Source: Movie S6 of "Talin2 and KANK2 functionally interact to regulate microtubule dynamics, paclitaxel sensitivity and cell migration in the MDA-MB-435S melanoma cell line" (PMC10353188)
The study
The authors work with the human melanoma cell line MDA-MB-435S, grown on uncoated surfaces. They use siRNA to lower individual talin and KANK proteins and test what these do in focal adhesions (integrin-based attachments to the surface), in the microtubule network, in sensitivity to the drug paclitaxel and in cell migration. KANK2 is a protein of the cortical complex that stabilizes microtubules near focal adhesions.

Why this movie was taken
It is one of a set of live recordings used to measure the velocity of microtubule growth; a control-siRNA movie is the comparison. The cells stably express EB3 fused to the fluorescent protein Dendra2 (green), which binds the growing tips of microtubules. They were transfected with KANK2-specific siRNA and imaged 48 h later. Single panel, confocal microscope, 63x oil objective; the methods give one image every 13 s for five min per cell. No clock is printed. Scale bar 10 µm.

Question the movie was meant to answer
How do growing microtubule tips move in a cell treated with KANK2 siRNA, and is their growth velocity the same as or different from that in control cells?

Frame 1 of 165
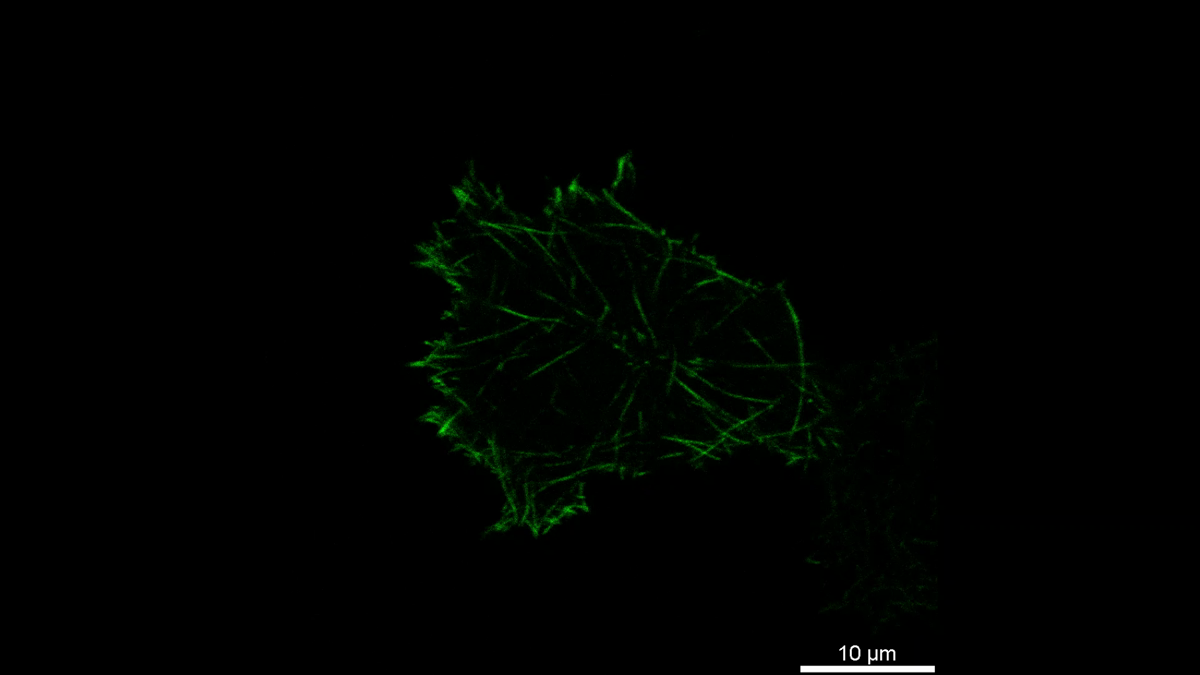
Microtubules in this melanoma cell grow by adding GTP-tubulin at their plus ends. EB3 binds the fresh, not yet matured lattice there and falls off as it ages, so EB3-Dendra2 normally marks each growing tip as a short comet and leaves the older polymer dark. At the periphery, KANK2 helps link talin-containing integrin adhesions to the cortical complex that captures and stabilizes microtubules. The siRNA therefore tests whether losing that link changes how fast the tips grow; the knockdown itself cannot be seen here, and velocity needs later frames and the control.

The array is now intact and broadly radial. Short EB3 spots cluster near the cell centre, probably around the organizing centre, and EB3-labelled microtubule segments fan out from there. Some run along the cell margin, and EB3 is dense in the ragged protrusions of the free edge, so plus ends still reach the cortex with KANK2 targeted. Many segments are several micrometres long, longer than typical comets. Probably abundant EB3 also coats some of the lattice, although tip movement during a slow scan could lengthen them, so only displaced ends will report growth. The neighbouring cell is much dimmer, probably because it expresses less EB3-Dendra2 or lies partly out of focus.

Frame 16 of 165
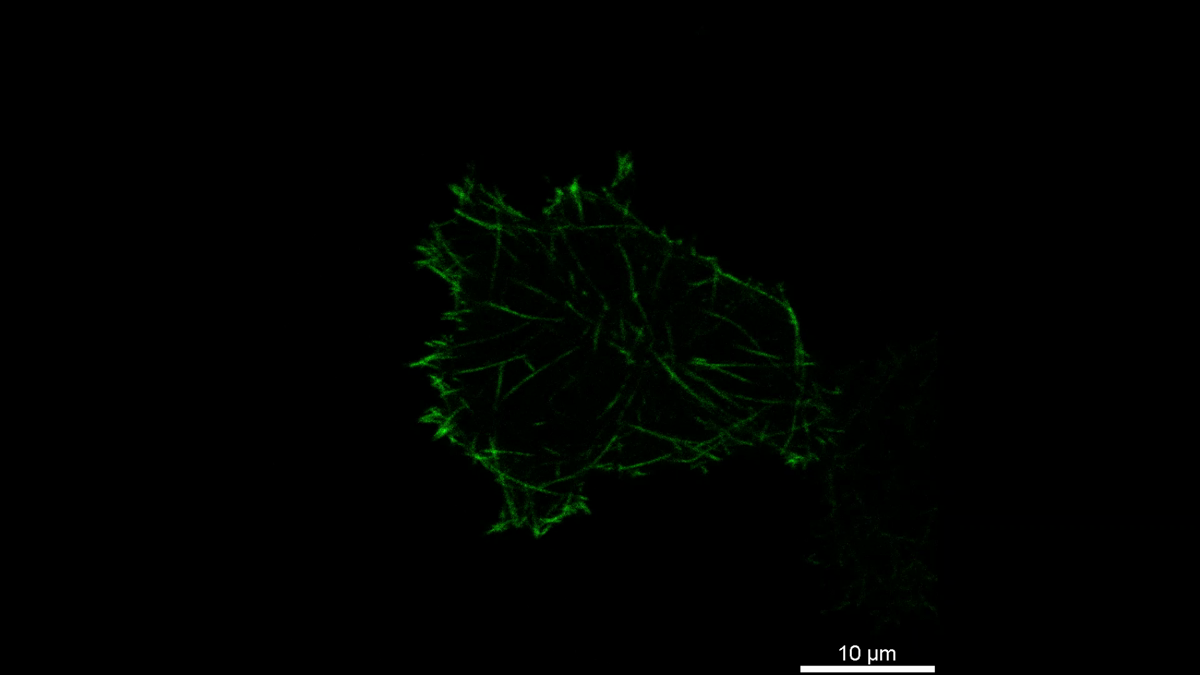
Microtubules keep growing outward with KANK2 targeted, while the array around them holds its radial plan. Left of the cell centre, one EB3-marked microtubule lengthens stepwise toward the edge by about 2.5 µm while its rear end stays put, and a shorter one nearby extends likewise. Since the EB3 stretch lengthens instead of travelling as a comet, EB3-Dendra2 probably does coat lattice as well as tips, which makes scan motion a weaker explanation for the long segments.

If the movie holds one image every 13 s over five minutes, this interval is about 26 s. That puts the first tip near 6 µm/min, a rough value from one microtubule that cannot be judged without the control.

EB3 also fills in along the rounded margin and the concave lower edge, consistent with growth guided along the cortex. A long segment at the upper margin largely disappears late in the interval, through shortening, EB3 loss or movement out of focus. The protrusions remain EB3-rich and barely move.

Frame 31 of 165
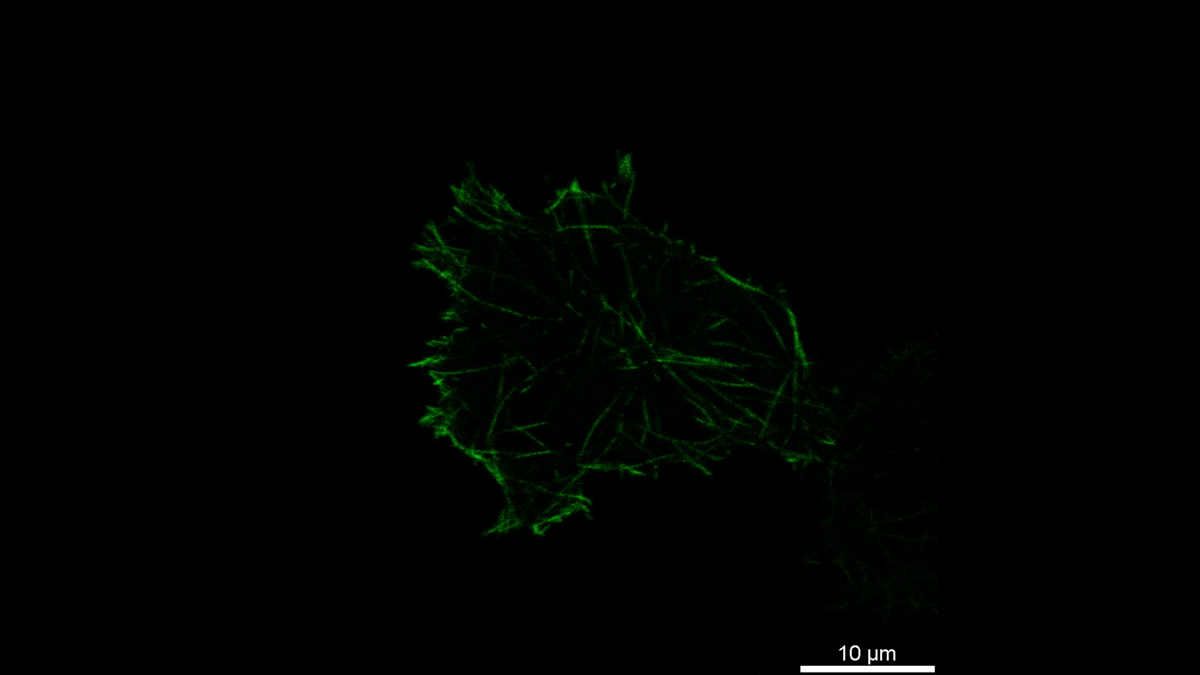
Microtubules continue to extend in this KANK2-targeted cell, but not all of them grow outward. One growing from the centre toward the concave lower edge lengthens by about 4 µm and reaches it, advancing mostly in the later part of the interval while its rear stays near the centre. The microtubule followed earlier on the left adds a similar length but bends toward the lower margin. EB3 fades along its older portion, so the lattice coating is probably temporary, lost as the polymer ages.

Another EB3-marked end advances about 3 µm inward from the upper protrusion. A shrinking end would normally lose EB3, so this is probably a plus end growing back from the cortex.

With the same assumed timing, the two outward tips run at roughly 9–10 µm/min and the inward one near 7, all above the first estimate. They are too few to show acceleration, and only the control can reveal a KANK2 effect. The cell outline and EB3-rich protrusions barely change, so microtubules are remodelling within a nearly stationary cell.

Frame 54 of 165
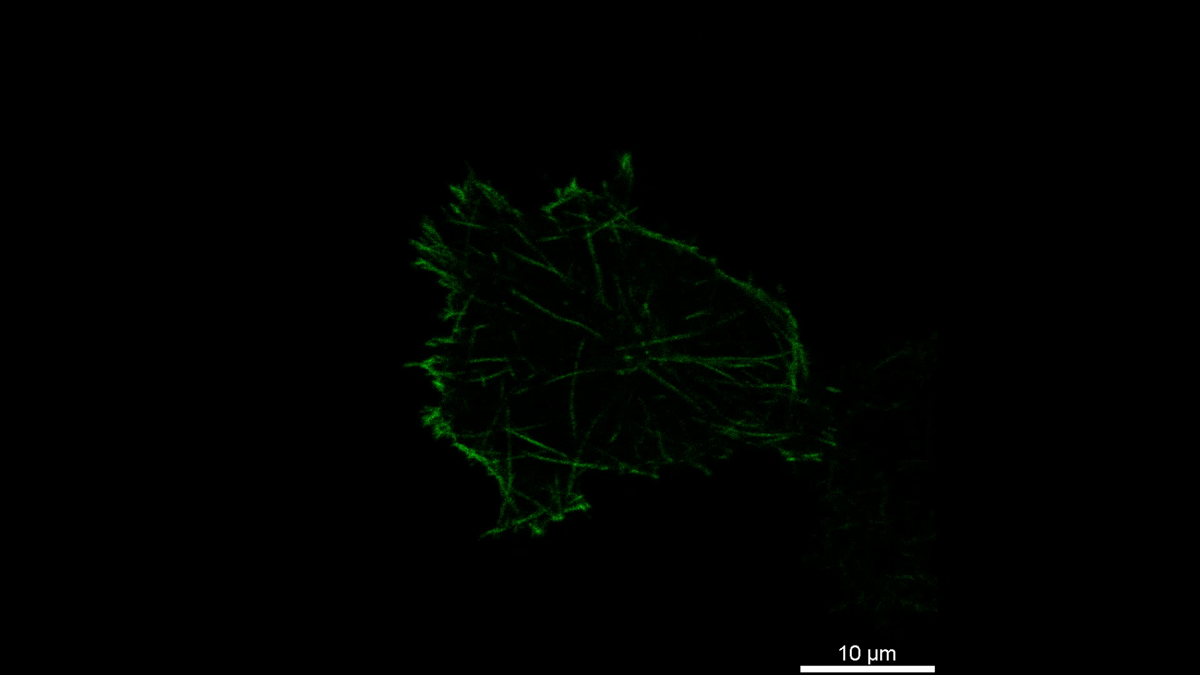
Microtubules keep growing from centre to cortex, and several can now be followed through growth, arrival and EB3 loss. The fastest starts just above and left of the centre and runs toward the upper-left margin, its tip gaining about 6 µm over the last 26 s, near 13–14 µm/min on the assumed timing. Below it, another EB3-marked microtubule advances toward the lower margin by about 6.5 µm over the 39 s interval, near 10 µm/min. On the opposite side, the ends of the long central bundle extend about 3 µm, mostly in the middle of the interval, and reach the far margin, while EB3 joins up along the upper cortex.

The end growing inward from the upper protrusion surges by more than 3 µm within one 13 s step, then nearly stops, so growth is not uniform and any average velocity depends on whether pauses are counted. A straight segment near the neighbouring cell fades, as does the older part of the one that reached the concave edge, through EB3 loss or shortening. The cell edge barely moves. Plus ends therefore still grow and reach the cortex with KANK2 targeted, sometimes faster than the earlier estimates, but whether their speed differs still requires the control.

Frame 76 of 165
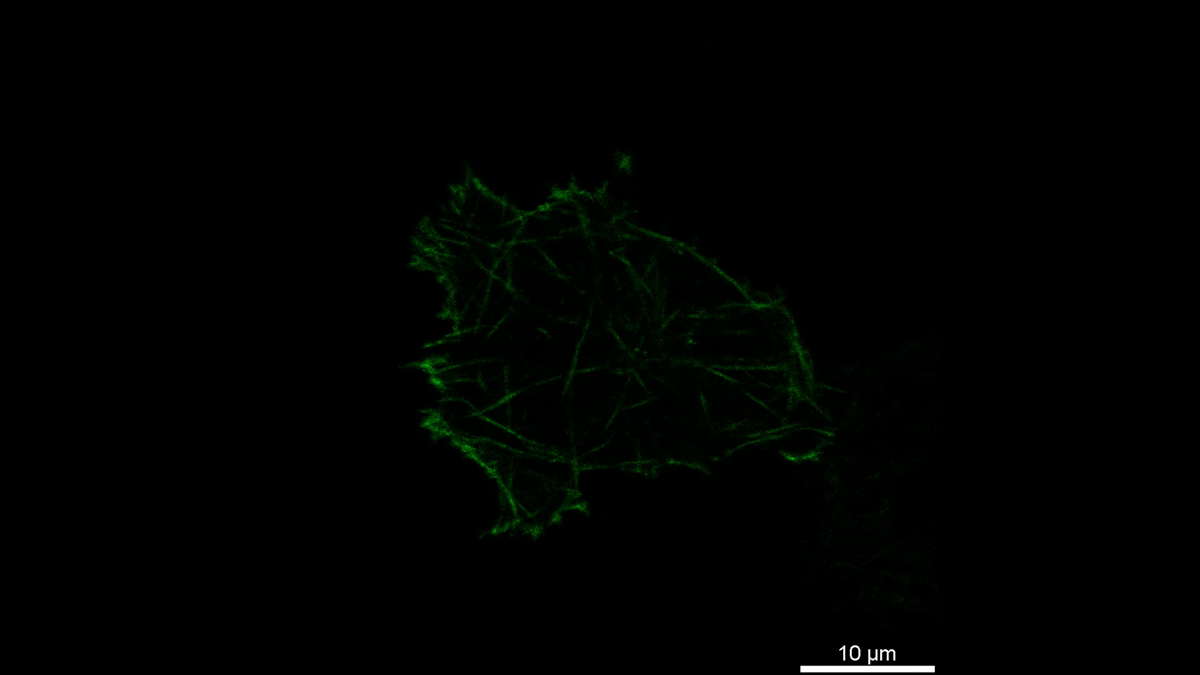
Microtubules keep growing steadily with KANK2 targeted, and several now run obliquely across the radial plan. One EB3-marked end starts near the left margin and advances inward and upward to the upper cortex, about 7.5 µm over 39 s, or near 11–12 µm/min on the assumed timing, fastest in the first step. Another, left of the centre, grows outward toward the left margin by about 6 µm, near 9–10 µm/min and close to its neighbours in the last interval. A third, below it, grows to the left margin and then slows or stops as it arrives.

The end growing inward from the upper protrusion apparently resumes after its slowdown, suggesting a pause rather than an arrest, although it overlaps another microtubule and its identity is uncertain. EB3 disappears from the rear of an upper-left segment as its front advances, and from the inner part of the central bundle, which supports temporary lattice coating. The protrusions barely move. Only the control can show whether these speeds are altered.

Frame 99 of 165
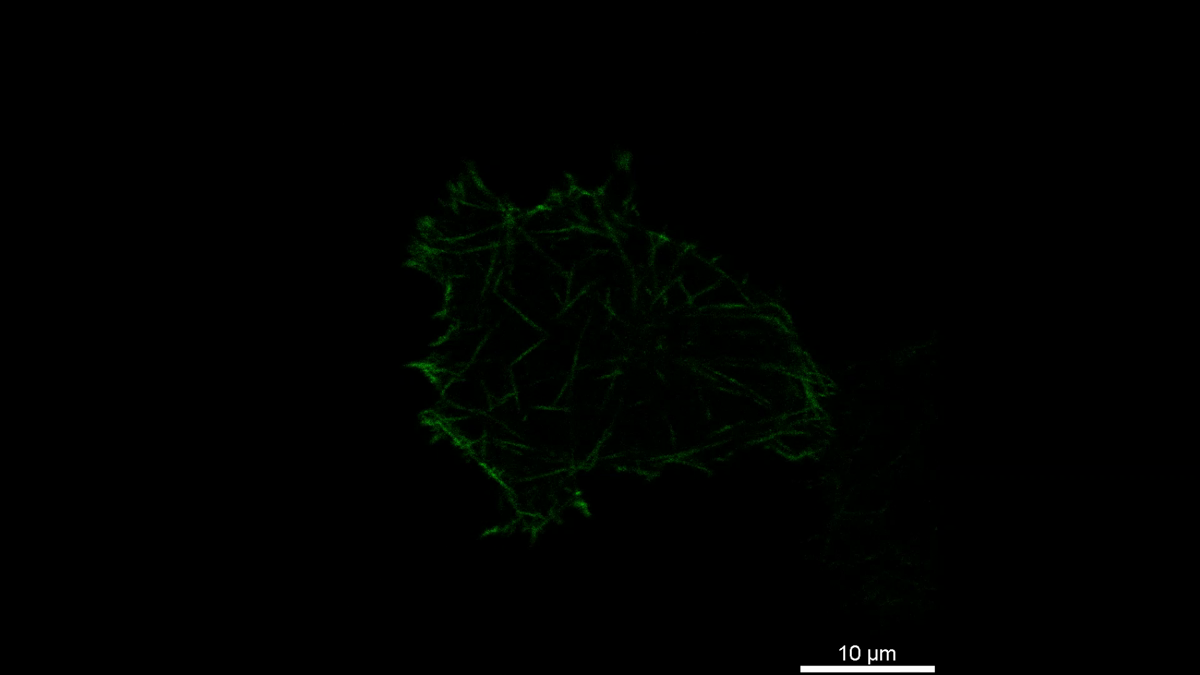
Some new growth now begins away from the centre. Between the centre and the left margin, two EB3-marked arms start near a short spot and lengthen from an almost fixed corner, one toward the upper left (about 5 µm) and one toward the lower left (about 3.5 µm). Two lengthening ends argue against a single bent microtubule. Probably two plus ends grow from a shared site, such as Golgi-associated nucleation or a side branch, or by regrowth of older, EB3-free lattice; chance overlap is possible. Just above, another short segment lengthens obliquely toward the upper cortex and then slows, and a short crosswise segment appears later.

Nearby, a microtubule extends about 5 µm to the left margin, near 8 µm/min on average on the assumed timing, but slowing from about 12 µm/min to 7 or less as it nears the edge. The long one just left of the centre barely advances. EB3 along the upper-right cortex breaks up into short oblique segments, although bleaching may add to the fading. Outgrowth thus stays within the earlier range with KANK2 targeted; the control is still needed.

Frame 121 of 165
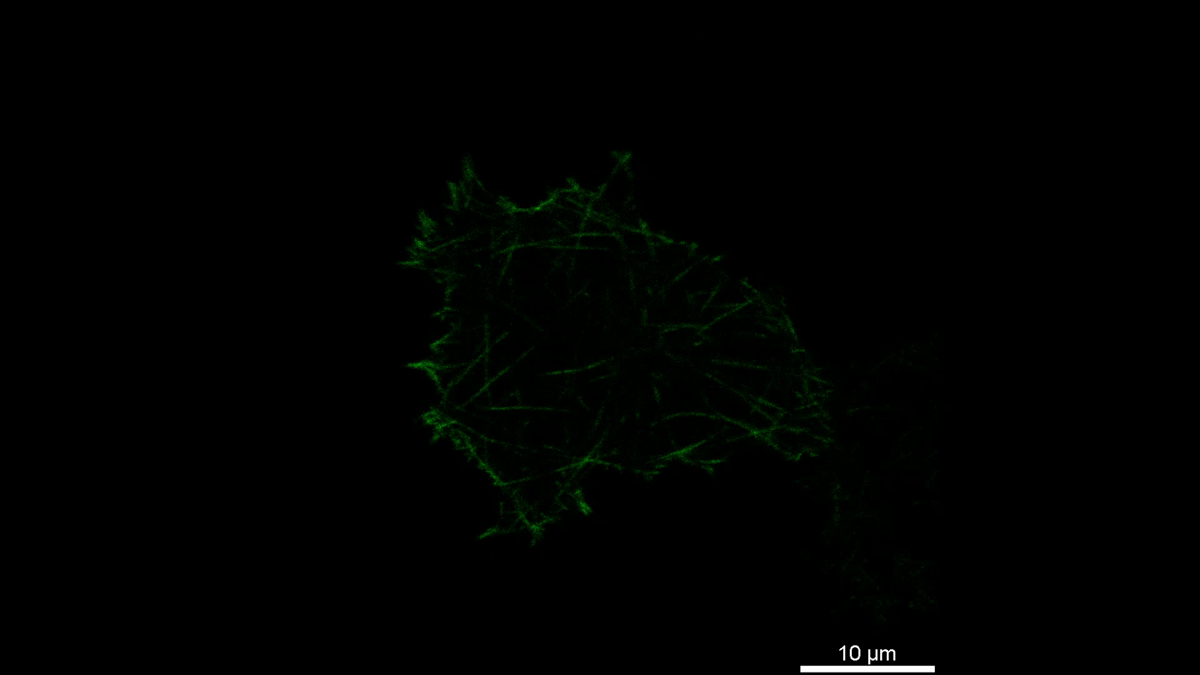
The paired arms left of the centre now behave independently, which fits two separate plus ends better than one bent microtubule, although it does not show how they began. The lower-left arm keeps its rear near the old corner while its tip grows about 5 µm toward the left margin, roughly 8 µm/min on the assumed timing and fastest late in the interval. EB3 fades from the upper-left arm in place, so that segment has aged or stopped growing.

Nearby, a microtubule grows nearly 6 µm along the left margin rather than toward it, at a similar rate. The crosswise segment lengthens toward the same edge while gradually slowing, and the long microtubule that had barely advanced loses its EB3, as expected once growth stops.

One tip advances from below the upper cortex toward the protrusion, and EB3 later lines a path into it. With KANK2 targeted, plus ends thus still enter peripheral regions within the earlier speed range, but capture and any velocity change remain untested without the control.

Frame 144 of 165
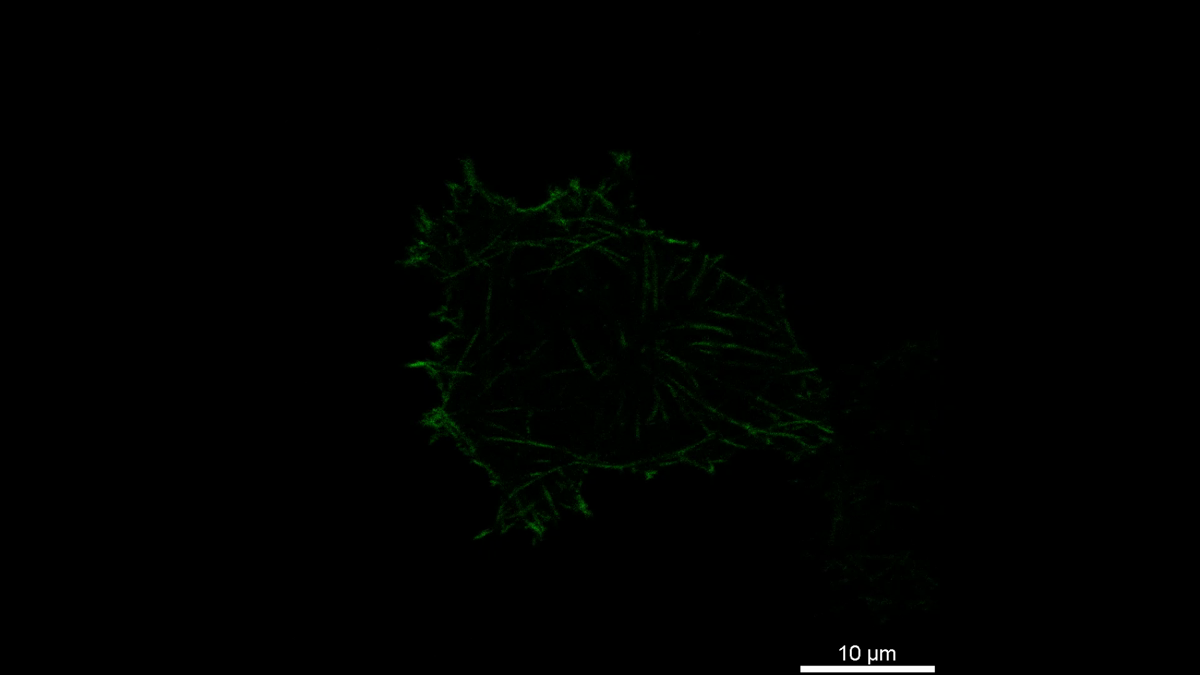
The microtubule array is renewing its radial outgrowth with KANK2 targeted, while older tracks fall silent. Several EB3-marked microtubules fan from the centre toward the neighbouring cell. Another grows about 5 µm from the centre toward the upper cortex, near 7 µm/min on the assumed timing and slowest in the first step. Right beside it, a parallel one grows the opposite way, its tip moving about 4 µm inward from the upper cortex at near 6 µm/min, so neighbouring tracks can carry plus ends of opposite direction.

On the left, the lower-left arm reaches the margin and then loses EB3, fitting growth that ends at the cortex. Two other segments lose EB3 with little advance, so cortical contact is not the only stopping point. From the same margin another end grows inward by more than 3 µm, while the microtubule running along it continues at only about 4 µm/min. A short segment also lengthens from a nearly fixed spot left of the centre, probably another regrowth or non-centrosomal start.

EB3 now forms a nearly continuous arc along the concave edge, probably several microtubules aligned by the cortex. Growth rates thus vary within one cell, so the control comparison needs many tips.

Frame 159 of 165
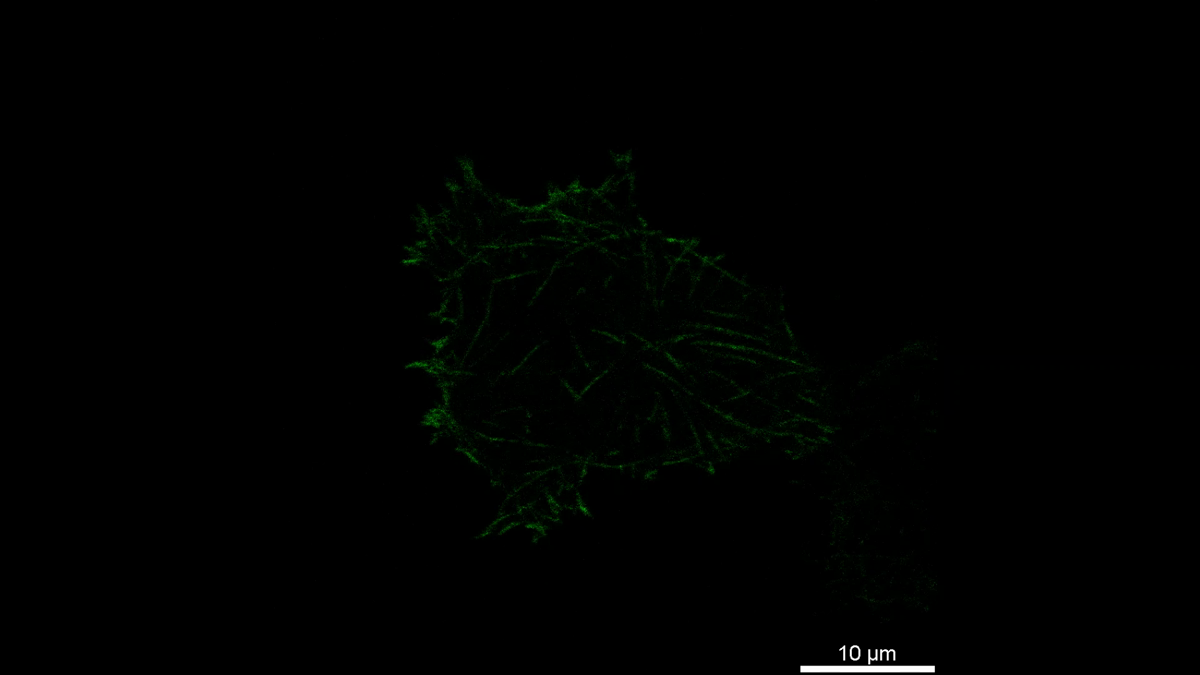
Microtubules with KANK2 targeted keep starting new growth near the centre as older tracks lose EB3. A segment arising just left of the centre, where a short EB3 spot fades, lengthens from an almost fixed rear to about 2.5 µm, mostly late in the interval. Further left, a second tip grows past the rear of the short segment seen earlier, also faster late (near 8 µm/min on the assumed timing), until its end meets another short EB3-marked segment in a sharp V. This corner forms by convergence, so a corner alone does not prove shared nucleation, which leaves chance overlap more plausible for the earlier paired arms.

From the upper cortex, one end grows inward about 3 µm, fast at first and then slower. The fan facing the neighbouring cell extends outward by about 2–3 µm, and other tips reach the concave edge while the EB3 arc there thins. The parallel, oppositely growing pair below the upper cortex fades, consistent with aging lattice, although the whole signal weakens and the neighbour dims alongside, probably by bleaching. Rates stay within the earlier range; the control must decide any difference.

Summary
Microtubules grow by adding tubulin at plus ends, and EB3-Dendra2 reports recently added lattice. The file holds 22 separate images, each shown for seven or eight frames; at 13 s per image it spans about 4.6 min. In this KANK2-targeted cell, a roughly radial array kept renewing itself within an almost stationary outline. From the start, EB3 marked segments several micrometres long. By about 0.4 min some lengthened from fixed rears, and by about 0.9 min older parts lost EB3, reflecting temporary coating.

Most followed tips grew outward, but one was growing inward from the upper protrusion by 0.9 min; it surged and had nearly stopped by 1.5 min. By 2.2 min some crossed the cell obliquely. Around 2.8 min, growth also appeared away from the centre, and by 3.5 min a tip approached the upper protrusion. Between 3.5 and 4.1 min one segment reached the left margin and lost EB3, others lost it without reaching the cortex, and two parallel tracks grew in opposite directions. At about 4.5 min new segments still arose near the centre. Signal fell by nearly half, and similarly in the neighbouring cell, probably by bleaching.

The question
With KANK2 targeted, plus ends still grow, mostly from the centre to the cortex, with curved, oblique, margin-following and inward paths (frames 31, 54, 76, 121 and 144). Twenty-two followed tips averaged 7.5 µm/min (range 4–13), with single steps from 0 to above 15.

In the control-siRNA movie, taking the same 13 s interval, 11 tips measured the same way averaged 7.0 µm/min (range 5–10). These two cells therefore show no clear difference. The comparison is weak: one cell each, hand-chosen tips, knockdown not visible, and 13 s sampling that hides short pauses. A modest change could be missed. In another melanoma line, RPMI-7951, KANK2 knockdown sped growth about 1.5-fold across more than 450 microtubules (PMC13081611). In HeLa cells, breaking the KANK1–talin link sped growth only at the periphery (PMC4995097), which a whole-cell average could dilute.

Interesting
EB3 stays on new lattice unusually long. Stretches just laid down here kept about 65% of their signal after 26 s, corrected for overall dimming, against about 33% in the control cell; in HT1080 cells decoration lasts about 2 s (PMC8606533). Slower lattice aging, or more EB3 in this cell, could explain it. The difference between these two cells is clear, but not that KANK2 causes it. Compare many cells matched for EB3 level, with endogenously tagged EB3, imaging every 1 s or faster.

Some growth runs inward from the periphery or starts away from the centre (frames 31, 99 and 144). This could be regrowth of older polymer, polymer turning at the cortex, or non-centrosomal nucleation. Inward growth is fairly secure; its origin is not. Co-image whole microtubules with centrosome, Golgi and γ-tubulin markers, and repeat in control cells.

Near the margin, tips behave differently: one slowed as it arrived (frames 76–99), while another was fastest close to the edge (frames 114–121). Patchy KANK2 loss or different adhesion contacts could explain this; it rests on single tips. The protrusions stay EB3-rich throughout. Co-image talin, KANK1 and residual KANK2, and compare edge with centre speeds in many cells.

